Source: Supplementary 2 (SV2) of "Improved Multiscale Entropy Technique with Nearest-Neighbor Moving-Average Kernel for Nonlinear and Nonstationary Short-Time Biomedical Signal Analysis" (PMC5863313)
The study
The authors develop an entropy measure for short biomedical signals and try it on simulated noise, ECGs and optical mapping recordings of electrical activity in isolated rabbit hearts.

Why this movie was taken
It is a reference view of one recording to which the measure is applied. An isolated rabbit heart was put into ventricular tachycardia by burst pacing and optically mapped. Colours show the phase of the action potential at each pixel, not raw voltage; there is no colour key in the frames. The paper does not say what the black areas are. Single panel, 64 x 64 pixels. Recordings were 3 s long at 600 frames per second; this file has 1995 frames. No clock or scale bar.

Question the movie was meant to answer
How do the action potential phases move across the mapped area over time, does the pattern repeat, and are there places where different phases meet, and if so how many, where, and do they stay put?

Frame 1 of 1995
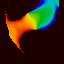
The system is a sheet of electrically coupled ventricular muscle in an isolated rabbit heart. In each myocyte, sodium current drives the upstroke, calcium current sustains the plateau and potassium currents repolarise the cell; gap junctions pass the depolarisation to neighbours. Normally a wave sweeps the ventricles once per beat and dies out against refractory tissue. Burst pacing can break such a wave so that it re-enters tissue that has already recovered, which can sustain tachycardia. The recording tests whether that happens here, by mapping where each site lies in its action potential cycle.

The mapped muscle is already out of step with itself: phase grades across a curved band, and its displayed stages squeeze together at two points on opposite edges of the band's waist. Around these points the phase order runs in opposite senses, as expected for a counter-rotating pair, or figure-of-eight re-entry. They are candidate phase singularities, where a wavefront would meet its own tail. The dark regions limit this reading: they may be another phase or unmapped area, so a full cycle around either point is not yet shown. One frame also cannot tell which way the waves travel, or whether the points persist.

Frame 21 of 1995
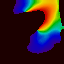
The muscle is conducting a wave that passes between the two meeting points and then splits into oppositely turning arms. Its earliest displayed stage invades dark territory past each point, one arm curling around the lower point and the other extending past the upper, while the latest stage withdraws from the waist and the far side of the band. A site in the old waist therefore steps through the displayed stages and then goes dark. This supports figure-of-eight re-entry with a shared central pathway, although no lap has yet been completed.

Much of the dark area must be excitable tissue in an undisplayed part of its cycle, which closes the phase sequence around both points; the outer dark margin may still be unmapped. The lower point barely moves and the upper shifts only slightly. Probably each arm pivots there because strong front curvature and recovering muscle limit excitation. Without a key, the upstroke cannot be assigned to one displayed stage.

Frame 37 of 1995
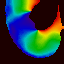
The two arms have curled around their pivots, met on the far side and fused, and the muscle is now conducting a shared front back toward the central path. The earliest displayed stage first bridges the gap between the arms, then pushes in between the two points, while the latest stage retreats to the opposite margin. This strengthens the case for figure-of-eight re-entry. The lap is not yet closed, because the fused front has only begun to enter the isthmus.

Where the arms fused, they probably found refractory muscle behind each other, leaving the recovered isthmus as a way out. The dark tissue there probably includes this excitable gap, but the missing key leaves that open.

The lower point stays put, while the upper drifts steadily along the isthmus in the direction of the shared front, perhaps because its pivot is not anchored by structure. The outer lower boundary has stopped advancing at a smooth curve, so the dark beyond it is probably unmapped.

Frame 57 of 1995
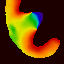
The shared front has now crossed the isthmus and is leaving it, so the muscle has re-excited the path between the two points. The earliest displayed stage bulges beyond the line joining them, with its ends swinging in opposite senses around the pivots. The dark muscle it entered had therefore recovered, supporting an excitable gap. The lap is nearly closed, but the front has not yet split again.

The front advances slowly here, its stages crowded behind it, while the latest stage retreats about one and a half times as far elsewhere. Slow conduction is probable, either because a narrow front must feed a widening expanse of muscle, or because that muscle is only partly recovered. Muscle at the outer margin near the fusion site still lags its neighbours, as expected where excitation arrived last.

The points have edged closer together, narrowing the isthmus. The upper point's drift along the isthmus has stalled and slightly reversed, while the lower one moved a little.

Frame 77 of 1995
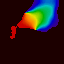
The muscle beyond the isthmus is now being re-excited, and the shared front is fanning out and turning around both points. Its earliest displayed stage first shoots out as a broad lobe on the upper-point side, then fills toward the outer margin and begins to creep beneath the lower point. The slow crossing thus gave way to fast spread with shallow phase grading, fitting release of a constrained front into well-recovered muscle. The lopsided lobe may reflect fibre direction or earlier recovery there.

Behind it, the arms of the previous wave run through their latest displayed stage and go dark. The fusion site keeps that stage as an isolated remnant, supporting its late excitation. With the front leaving the isthmus again, one lap appears essentially closed.

The upper point now drifts back toward the fusion side, opposite to the front, while the lower barely moves. This re-widens the isthmus, so its earlier narrowing was temporary, and the upper pivot looks like the less anchored one.

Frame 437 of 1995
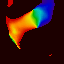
The muscle has sustained the same figure-of-eight circuit for about five more laps, each lasting about 74 file frames. A shared front is again leaving the isthmus, and the phases still run in opposite senses around just two clear meeting points. Each lap repeats the slow crossing, rapid fan-out, split and fusion, which fits stable, monomorphic tachycardia: the isthmus probably recovers before each front returns.

Both pivots move but come back. The upper one circuits a loop about half the isthmus width long each lap, and the lower makes a much shorter excursion. The isthmus is narrowest as the front leaves it and widest as the arms turn. From lap to lap the whole upper loop also creeps away from the lower pivot, toward the edge of the field, so the isthmus now averages roughly 15% wider than in the first lap. That suggests a functional rather than firmly anchored upper pivot.

A small island near the fusion site still lags its surroundings, so late excitation there recurs. The rim beyond the lower arm has changed its timing: in the first laps it was excited after the muscle beside it, but in the latest lap it runs ahead by roughly a seventh of a cycle. This could be a new early path from unmapped muscle, but weak edge signal is as likely, and the crowded phases there lack a complete surround, so I do not count further rotors.

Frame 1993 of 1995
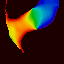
The muscle is still running the same figure-of-eight circuit about 21 laps later, at a nearly constant 72 to 76 file frames per lap. A shared front leaves the isthmus and fans out between the same two pivots, and over the last lap it splits, turns around both, fuses and re-enters. The circuit probably persists because tissue ahead of each front keeps recovering in time.

The lower pivot stays nearly in place. The upper one kept moving away from it for about three more laps, then settled into a loop that reaches the field edge, at times leaving only one pivot clearly in view as the arms fuse. The isthmus now averages about a quarter wider than in the first laps, and phase timing suggests that the front crosses it about 30% faster, as a broader, less curved front should. The shift and plateau suggest that the upper pivot found a new balance of excitation and recovery, though structure may weakly confine it.

The exit side is slightly further through its cycle than at 437, yet the late zone near the fusion site is broader. The lagging island there vanished in a few laps and returned, so local conduction or repolarisation probably varies. The rim's early timing lasted about four laps, faded, and recurs as a thin strip in the last. The rim also leads at times in the study's single-rotor recording, favouring an edge effect over extra rotors.

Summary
Ventricular muscle in this heart keeps itself in tachycardia by figure-of-eight re-entry. A wave crosses a shared isthmus between two pivots and splits into arms turning in opposite senses; these fuse on the far side and re-enter the recovered isthmus, as described for double-loop tachycardia elsewhere (PMC5874259). At frame 1 the wave is leaving the isthmus. By frame 37 the arms have fused, by 57 the new front has crossed slowly, and by 77 it fans out quickly, closing one lap. About 27 evenly spaced passages follow one another, 72 to 76 file frames apart. If the file spans the 3 s recording, that is about 9 per second, but its timing is uncertain. The same circuit is running at 437 and 1993, with no visible termination or breakdown into fibrillation. Over roughly the first nine laps the isthmus widens by about a quarter, then holds. The circuit probably survives because gap junctions keep delivering current to muscle whose sodium channels have recovered, although voltage, calcium and channel states are not shown.

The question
The movie answers this clearly for the main pattern. Phases sweep through the isthmus, around both pivots and back (frames 1, 21, 37, 57, 77), and this order repeats about 27 times. Two clear meeting points, of opposite turning sense, flank the isthmus. They persist but are not fixed: the lower keeps within a small area, while the upper loops each lap and its whole loop migrates away from the lower one until about lap nine, then stays there. The count is only partly secure, because the upper loop then reaches the field edge and is at times lost from view, crowded phases along the rim may reflect weak signal, and unmapped muscle could hold others. Much dark area is an undisplayed phase; the outer margin never shows any phase and is probably unmapped.

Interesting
The upper pivot meanders more than the lower and also shifts to a new place (frames 1 to 77, 437, 1993). The lower may be weakly anchored by structure, or the pivots may differ in refractoriness or fibre direction. I am confident of the difference and the shift, not their cause. Comparing both paths with histology or fibre imaging would test this.

The front crosses the isthmus slowly, then spreads two to three times faster, and the crossing quickens as the isthmus widens. This could reflect source-sink mismatch at the exit, which can slow conduction in other re-entrant circuits (PMC5874259), or incomplete recovery. I am fairly confident of the contrast, but phase spacing is not conduction velocity. Activation maps from raw voltage and premature stimuli in the isthmus could separate the two; a targeted lesion would test whether the isthmus is essential.

An island near the fusion site lags in most laps (frames 57, 437, 1993) but vanishes in a few, and the rim beyond the lower arm turns from late to early for about four laps around 437. Local slow conduction, wave collision, excitation from unmapped muscle or weak signal could explain them. I am moderately confident of the island, less of the rim. Raw traces there, and pacing from other directions, would show whether the delay belongs to the tissue or to the collision.

